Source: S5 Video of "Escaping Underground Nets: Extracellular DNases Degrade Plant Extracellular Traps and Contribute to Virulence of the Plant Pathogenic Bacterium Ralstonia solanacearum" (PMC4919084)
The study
Root border cells are loosely attached cells covering root tips; earlier work showed that they produce a matrix of protein, polysaccharide and DNA. The authors ask how this bacterium and border cells interact, and what two putative secreted bacterial nucleases, NucA and NucB, do. They compare wild-type bacteria, mutants and purified enzymes.

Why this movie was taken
It is one of a set of five films of bacteria with pea border cells. Here 10^7 cells of the ΔnucA/B double mutant (lacking both nuclease genes) were kept with about 10,000 border cells from 2-day-old pea seedlings at room temperature for 24 h. Purified NucB was then added to 10 μg/ml for one more hour before observation. Single-panel light microscopy at 400X; no fluorescent marker is described. No clock, scale bar or labels are visible in the two frames seen; the frame interval is not stated. About half of the 818 frames are duplicates.

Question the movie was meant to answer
Where are the bacteria relative to the border cells, and how do they move, if at all, after NucB treatment?

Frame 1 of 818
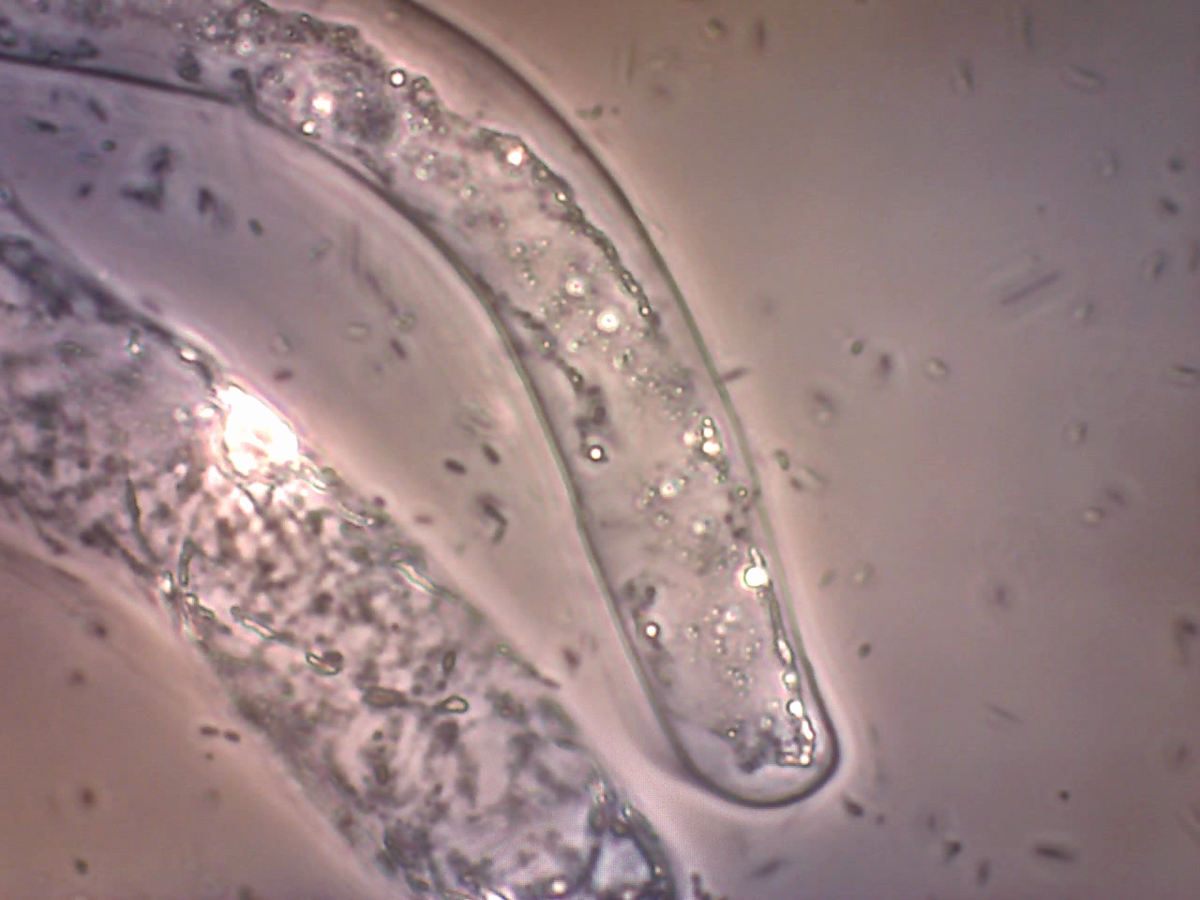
Two detached pea border cells lie among *Ralstonia solanacearum* that lack both secreted nucleases. Living border cells normally surround themselves with a matrix of protein, polysaccharide and DNA, and pea root caps and border cells trap soil microbes in part through that DNA (PMC6401486). A bacterium that secretes nucleases could cut itself free; this mutant presumably cannot do so as well, so purified NucB was supplied for an hour after 24 h of contact. The film therefore asks whether the bacteria are held near the cells or free to move once the enzyme has acted.

At this moment the bacteria are mostly dispersed. Short rods, singly or in small groups, sit at many depths and orientations in the medium, including the space between the two cells. In the companion film of the same mutant without added enzyme, trapped bacteria do not plaster the wall; they stand off it as a broad, crowded, nearly still swarm. No such swarm is visible here, which would fit a DNA matrix opened by NucB, but the matrix is unlabelled and one frame cannot show swimming.

The curved cell keeps an intact-looking wall, but its granular, droplet-filled protoplast has drawn away from it in places, suggesting plasmolysis or decline. The neighbour is coarsely mottled and probably degenerating; whether the dark bodies there are bacteria on its surface or cell contents is unclear.

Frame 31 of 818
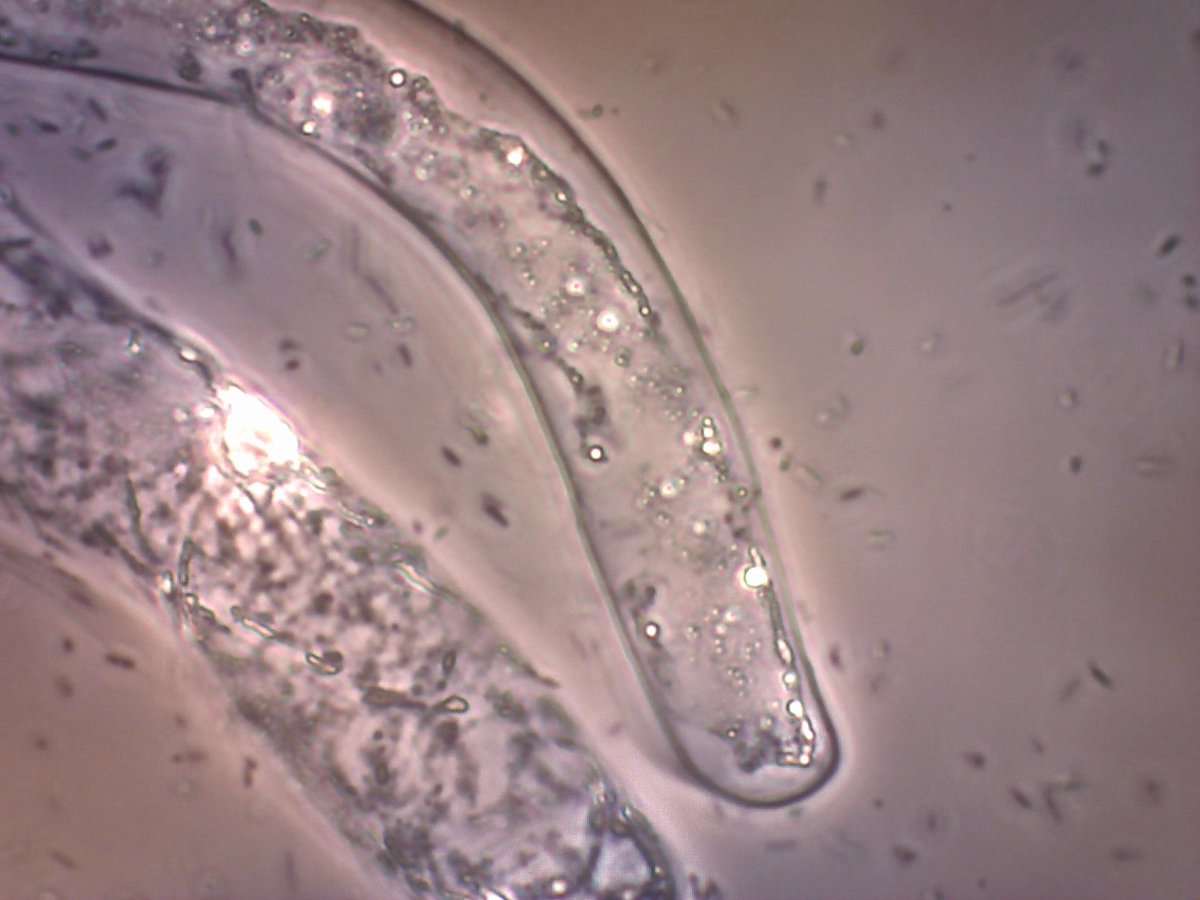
Many of the nuclease mutants are now free to move around the border cells. From one sampled moment to the next, most rods in the open medium and some between the two cells are replaced or turned in unrelated directions, or shift in and out of focus. Because their neighbours stay put, bulk flow is unlikely to explain this. Flagellar swimming is probable, although Brownian motion contributes and single paths cannot be followed across these gaps.

A minority remain held. A small group just outside the curved cell's wall and several bodies between the cells keep their places, while one long rod or chain pivots back and forth without leaving, as if tethered. Residual matrix could hold them, but so could adhesion to the glass. This mixture fits partial release by NucB without proving it.

The rod-like outlines on the mottled neighbour stay fixed, so they could be attached bacteria or cell material. The curved cell's granules show no streaming, consistent with a declining protoplast, though the interval may be short.

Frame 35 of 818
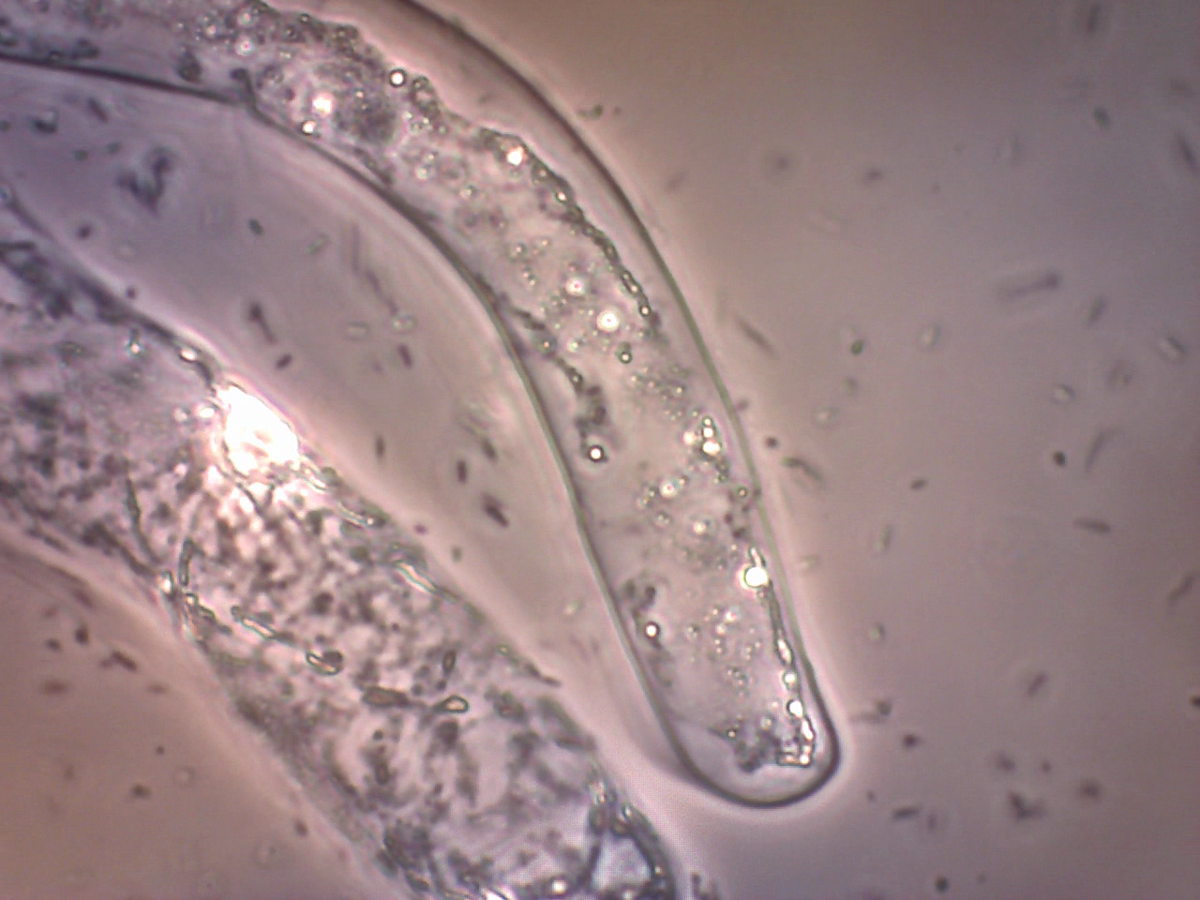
The nuclease mutants keep moving around the border cells, even right beside the wall, without visibly building up there. Over this short interval the rod near the curved cell's tip shifts slightly and is then gone from that place. Other rods appear just outside the wall and just beyond the tip. Most rods in the open medium have also changed place or angle, while some neighbours barely jitter, which again argues against bulk flow. The smallest steps, about a body length or less, could be Brownian; the larger rearrangements probably include flagellar swimming.

The held minority persists. The long rod or chain changes its angle but stays on the same spot, while a clump and several rods between the cells remain fixed, beside others that have moved. Bacteria in the same gap therefore differ in freedom, as expected if attachment is local, whether to leftover matrix or to glass. Neither pea cell visibly changes.

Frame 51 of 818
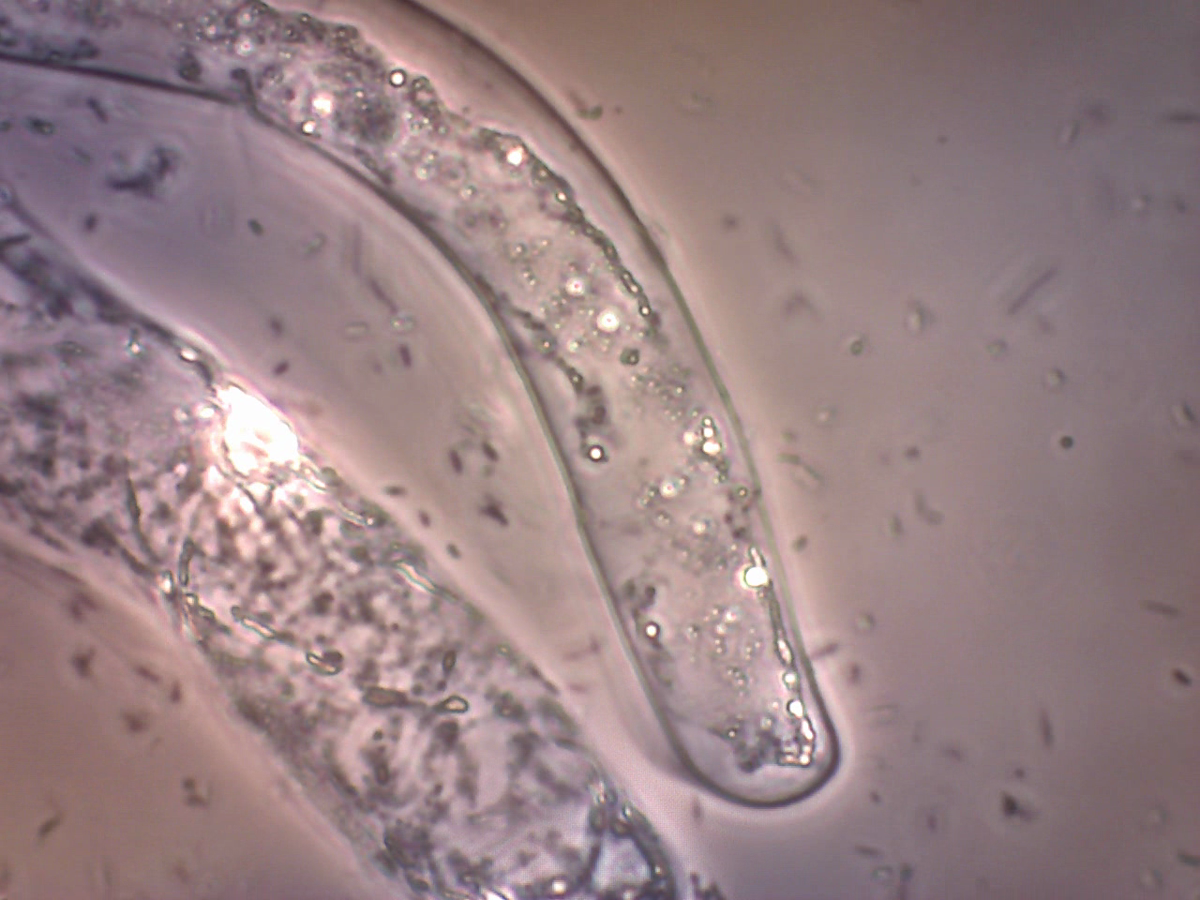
The nuclease mutants still reach the border cell surface without accumulating there. Rods near the curved cell's tip are replaced repeatedly, and one now touches its wall, perhaps the same rod seen nearby just before, though contact alone does not show attachment. Flagellar swimming looks more likely: a faint smear longer than a resting rod crosses the medium briefly, as a cell moving during exposure would leave, whereas a dark round body nearby barely drifts, giving a rough idea of slow Brownian movement.

The held bacteria are not all rigidly fixed. The long rod or chain is still pivoting on its spot, and clumps, one between the cells and one beyond the tip, change shape without dispersing. This corrects the earlier description of the clump between the cells as fixed. Loose links, perhaps residual matrix or the bacteria's own exopolysaccharide, could allow this, as could partial adhesion to glass. Both pea cells remain unchanged.

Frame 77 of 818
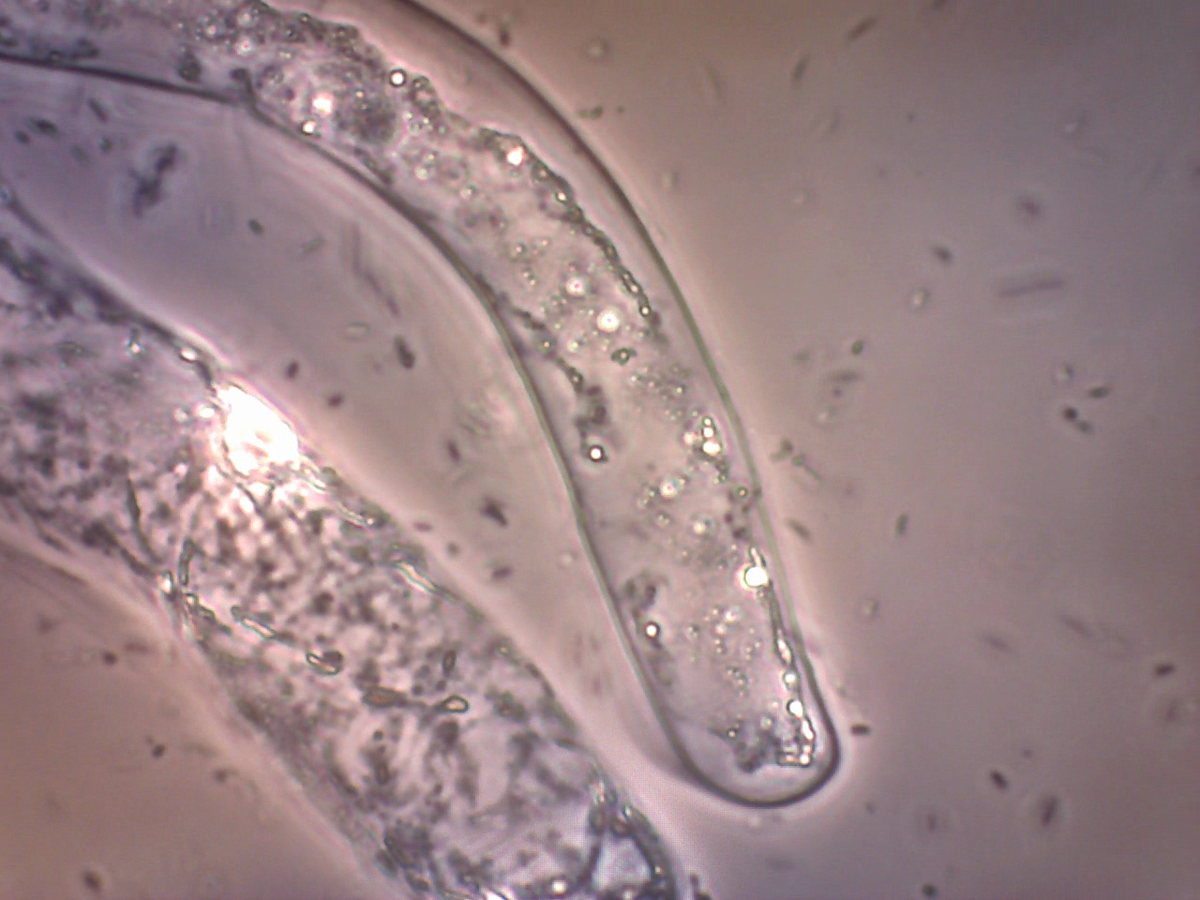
The bacteria still split into a mobile majority and a loosely held minority, and a cell can apparently leave the second group. In the gap between the pea cells, one rod of a neighbouring pair jitters and is then gone from its place, while its partner stays. It may have detached, or simply left the focal plane. A local, breakable hold, from remnants of matrix or from glass, would explain this better than a continuous gel.

The larger clump in that gap turns markedly without breaking up, so its members are joined to one another but only weakly anchored. The long rod or chain swings early, then changes angle little, a wobble that thermal motion could supply. The clump beyond the curved cell's tip is no longer recognizable, though whether it dispersed or drifted away is unclear.

Free rods keep changing along both pea cells without building up. The rod-like bodies on the mottled cell stay fixed.

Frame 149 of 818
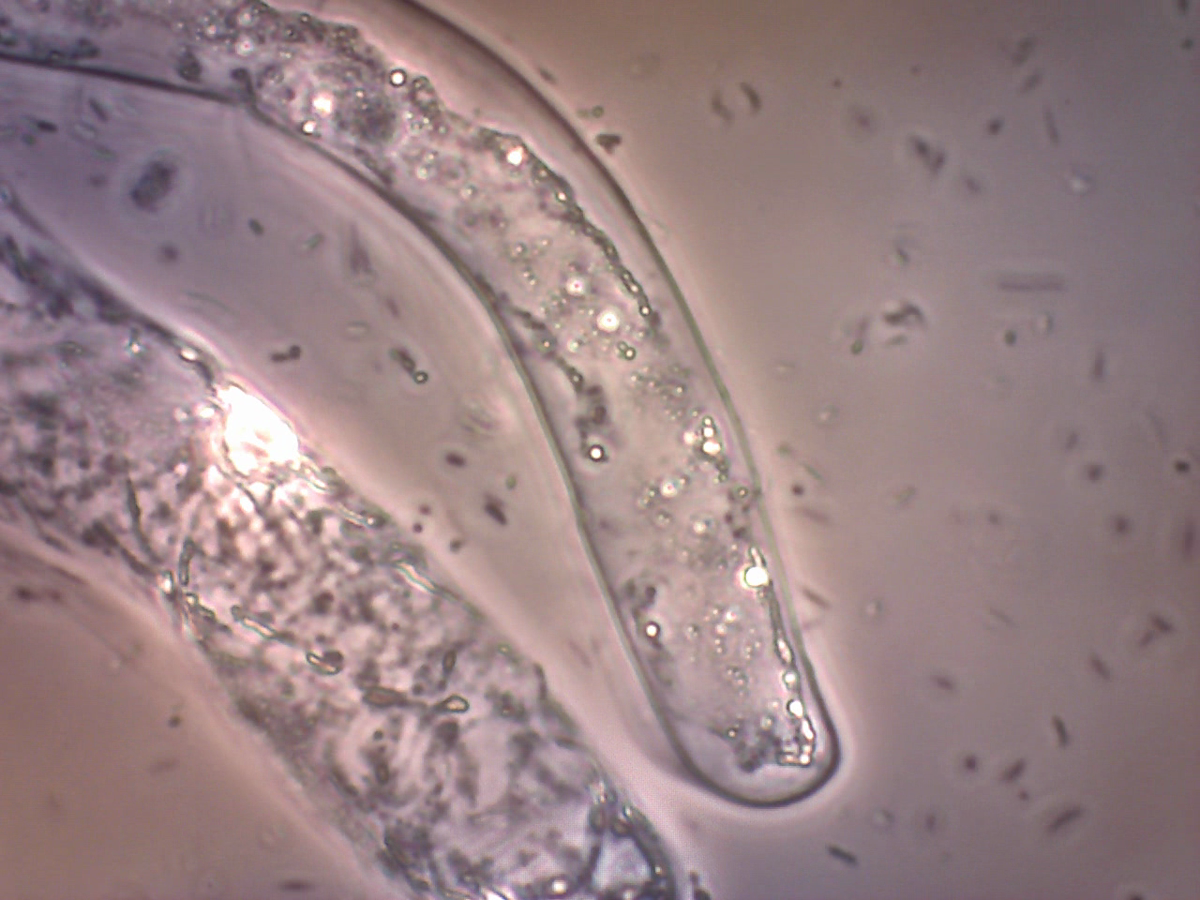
The nuclease mutants keep exchanging places around the border cells, and some gather briefly in loose groups without forming a coat on the wall. Rods beyond the curved cell's tip turn over at every sampled moment. One appears there with a thin streak trailing back toward the wall and is gone by the next, as expected of a fast swimmer, although a short chain could look similar. Late in the interval, a small group comes to lie against the curved cell's outer wall and another appears in the open medium. These could be small aggregates drifting into focus or chance overlaps, so neither shows capture.

The gap between the pea cells remains accessible, since a paired body appears there where none lay before. The long rod or chain holds its spot, and the larger clump turns, blurs and looks more compact while staying together. Such cohesion fits bacterial exopolysaccharide or residual matrix, but does not identify either. Both pea cells are unchanged.

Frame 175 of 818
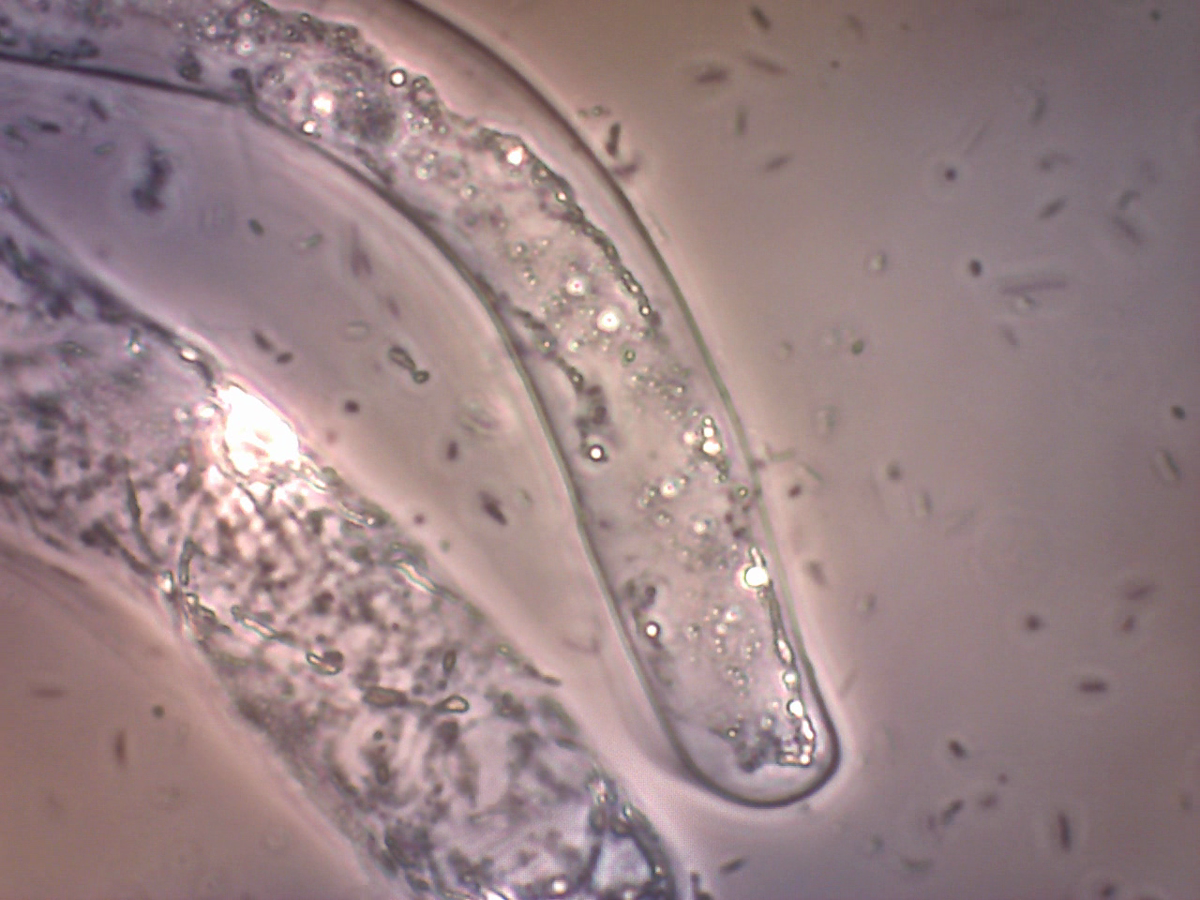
The nuclease mutants now show a group reaching the pea cell surface. The small, loose aggregate seen in the open medium travels as a unit, in a steady course, to the curved cell's outer wall. Just as it arrives, the group already lying there becomes longer and bulkier, so the two touch or overlap. Its members change outline on the way, as cells joined by flexible material, perhaps exopolysaccharide or DNA, would.

The aggregate probably swims there, driven by flagella on some of its members. It covers roughly half to two-thirds of a body length per film frame, far too steadily for Brownian motion. Small dark bodies in the medium creep in much the same direction, along the curved cell and away from its tip, so a weak shared current probably exists, but they go about ten times more slowly. Bodies that stay put nearby are probably on the glass. Attraction to the root cell is not shown, and a faster layer of flow at the aggregate's own depth cannot be excluded.

Elsewhere single rods keep exchanging, the long rod wobbles in place, and the clump in the gap turns. No dense coat forms.

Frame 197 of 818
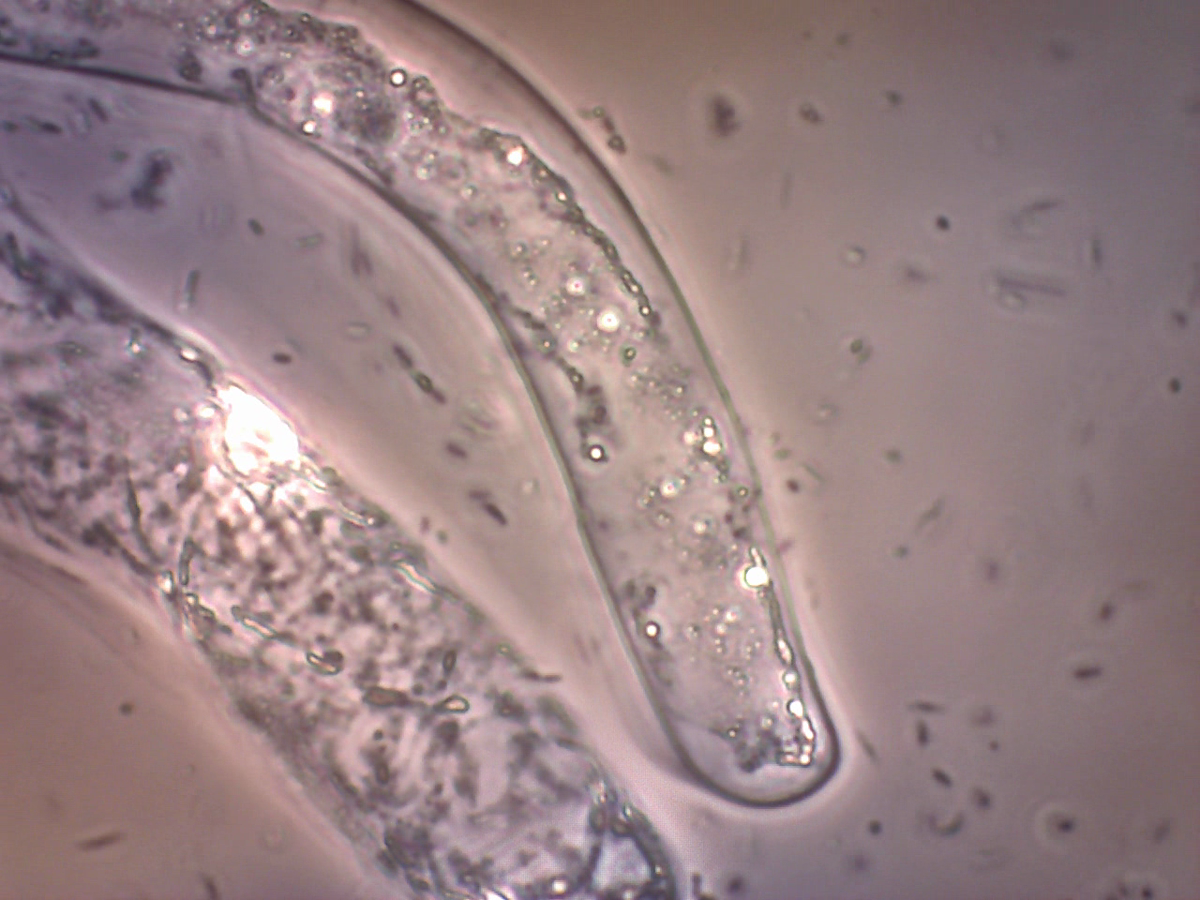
The aggregate that reached the curved cell's wall leaves again, so its contact there was brief. A compact clump, blurred as the arriving one was, separates from the group beside the wall and travels outward and along the cell, step after step, while the in-focus rods that were already there stay. The departing clump is therefore probably the visitor itself, still cohesive, rather than a piece of the resident group. A weak hold is what NucB-cut matrix should give, but chance contact without any matrix would look similar.

The dark round body meanwhile creeps the other way, toward the curved cell, so one shared current cannot explain both. The clump's steady path suggests that flagella on some members push it, although it now moves more slowly than on its approach and flow may differ with depth.

In the gap between the pea cells, the paired body now extends into a short row, as end-to-end rods turning into view would, and the larger clump still turns in place. Single rods keep exchanging, the long rod or chain holds its spot, and neither pea cell changes.

